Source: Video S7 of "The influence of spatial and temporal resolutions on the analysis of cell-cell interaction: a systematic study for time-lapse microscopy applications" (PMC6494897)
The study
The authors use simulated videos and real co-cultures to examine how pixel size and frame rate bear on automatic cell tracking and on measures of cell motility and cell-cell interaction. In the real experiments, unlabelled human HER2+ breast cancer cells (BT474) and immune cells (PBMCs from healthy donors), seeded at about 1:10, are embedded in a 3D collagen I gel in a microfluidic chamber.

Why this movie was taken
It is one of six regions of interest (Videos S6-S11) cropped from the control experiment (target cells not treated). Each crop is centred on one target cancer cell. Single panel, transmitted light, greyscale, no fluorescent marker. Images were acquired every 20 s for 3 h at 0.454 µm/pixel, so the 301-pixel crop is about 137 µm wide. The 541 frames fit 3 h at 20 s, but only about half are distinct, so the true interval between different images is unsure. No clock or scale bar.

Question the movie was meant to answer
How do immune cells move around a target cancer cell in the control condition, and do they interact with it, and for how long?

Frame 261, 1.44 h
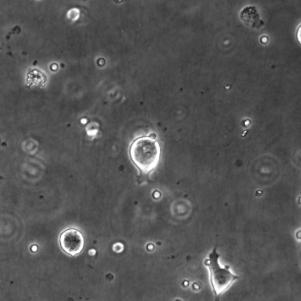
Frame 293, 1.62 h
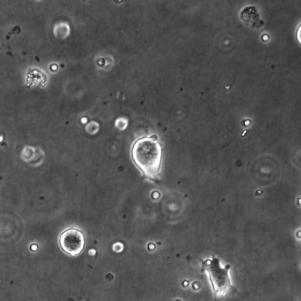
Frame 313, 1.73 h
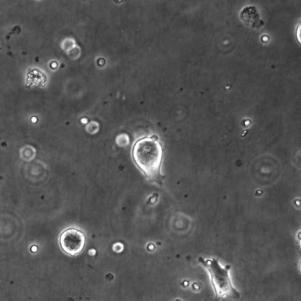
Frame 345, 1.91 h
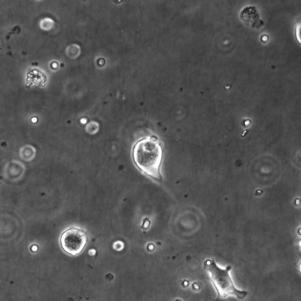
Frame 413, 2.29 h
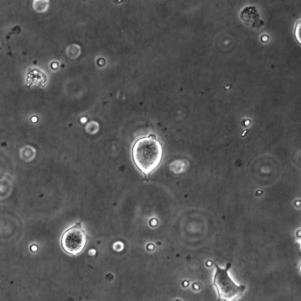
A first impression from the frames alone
Immune cell superimposed on the target for about 20 minutes looks smaller and altered: transient cell-in-cell or passage over it?. Seen: after meeting the flank and blurring, the visitor is replaced by an irregular bright patch, then a compact ring or granular disc within the target outline, which finally straddles the margin and leaves as a free round cell. While superimposed it seems smaller and less regular than before and after. A faint ring already lay in this part of the target before entry (about 1.4-1.8 h) and is hard to find after the exit (2.14 h on). Known: lymphocytes can enter and leave other cells alive (emperipolesis). Inference: crawling over or beneath is simplest, but a temporary, reversible entry would give the same exit. The notes' argument from the exit excludes lasting internalisation only. The earlier ring may be a vacuole or nuclear feature that changed during the visit.

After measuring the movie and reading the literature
Immune cell passes across a tumour cell's image
In one event, a small immune cell reached a tumour cell, overlapped its image for about 11 minutes and left intact; crawling over or under it is the simplest reading, but no image shows the depth, so a brief entry is unlikely rather than ruled out.

The test that would decide this, a depth series or a membrane dye, does not exist for this movie. What follows concerns one event: one immune cell and one untreated tumour cell in collagen.

Seen: at about frame 317 the immune cell meets the left flank. It blurs into a wide ring (319-337), shows as bright patches at the upper-left rim (339-344), then as a compact ring or bright body inside the outline, straddles the right rim (370-374) and moves off. Overlap is about 11 min, contact plus overlap about 19 min. No frames are repeated.

The first reader thought the visitor smaller and altered. In matched states it is not: ring form 6.1 um inside and 5.7 um after; compact form 4.4 and 4.3 um; only defocused forms are larger, 7.5 and 6.8 um (4-6 hand-windowed frames each, and a control fit failed). It moves 1.4-4.8 um/min while superposed and 1.0-1.5 after. The free cell shows the same series of forms.

The faint ring in the tumour cell was there, in one fixed place, and is still seen at frame 344 beside the visitor's patches. It is not found after exit. It is a separate object. Its loss coincides with the visit and with tail retraction and rounding; one case cannot separate them.

Inferred: passage over or under, about 84%. For it: speed, matched size, covered texture back at once, and no fall in tumour-cell area on exit. Against it: area rises from about 116 to 124 um2 at about the time overlap starts, though it stays up afterwards; and the saturated rim hides the crossings.

Of four independent movies, one (S9) shows overlaps: five episodes on two tumour cells. Four are passages of about 4-8 min. The fifth is unlike this event: a small ring (ridge 3.2 um, against 4.5 um for a free neighbour) sits nearly still, 0-0.23 um/min, over frames 122-140, within a stay of about 16 min. That could be a held or wrapped cell, and it is why entry keeps about 9%. None was seen on the central cells of S8, S10 and S11, which were sampled only in part. S6 is the same field.

The source supplement says target cells were masked to avoid detecting immune cells 'inside' them, and Fig. 6a draws a track through this very cell, probably this visitor. The nearest opened paper, on megakaryocyte emperipolesis, proves minutes-long transit with intact exit in other cells. Nothing new is established here.

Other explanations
1. True brief entry and exit (emperipolesis-like), about 9%. For: position inside the outline, intact exit, known minutes-long transit in megakaryocytes, the still S9 ring. Against, in this event: free-like speed and size, no fall of host area on exit.
2. Pocket or partial wrapping at the surface, about 5%. Same evidence; not separable here.
3. Ring and patch are a target vacuole or nuclear feature, about 1%. Against: the target's ring and the visitor's patches are seen together at 340-344; no other immune cell takes the visitor's place. A visit-induced change of the target's own ring is a separate question: it went with tail retraction and rounding (345-353), n = 1, undecided.
4. Duplication, splice or crop artefact, below 1%.

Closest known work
Nearest opened: PMC6494422 (opened in part), neutrophils cross megakaryocytes, some in minutes, and leave alive, with membrane-labelled proof. Same: time scale, intact exit. Differs: cell types, and proof of enclosure, which is lacking here.
PMC6494897 (source, opened): event probably drawn as a track in Fig. 6a; no biological reading.
PMC3610684 (opened in part): immune cell lines enter many tumour lines, including MCF-7 and SK-BR-3; enclosed cells, not a short transit; BT474 not in the passages read.
PMC6650390 (opened in part): NK-target contacts in collagen, mean 47.9 +/- 49.5 min, 37 of 86 non-cytolytic. A 19-min harmless contact is ordinary.
PMC5630614: search abstract only.
Left as new: nothing established; only an unproven possibility of brief entry.

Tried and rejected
Two halo-tracking runs lost the target; a check is the checked one, and still jumps in a few overlap frames. Automatic visitor segmentation failed inside the outline. The first ring fit locked onto the rim, replaced by a check. Its stationary-cell control failed. In S9 the ring fit jumped to the wrong place after frame 140, and the outline area included neighbouring cells, so S9 area is not used. Rim brightness at the crossings is saturated and cannot test membrane continuity.

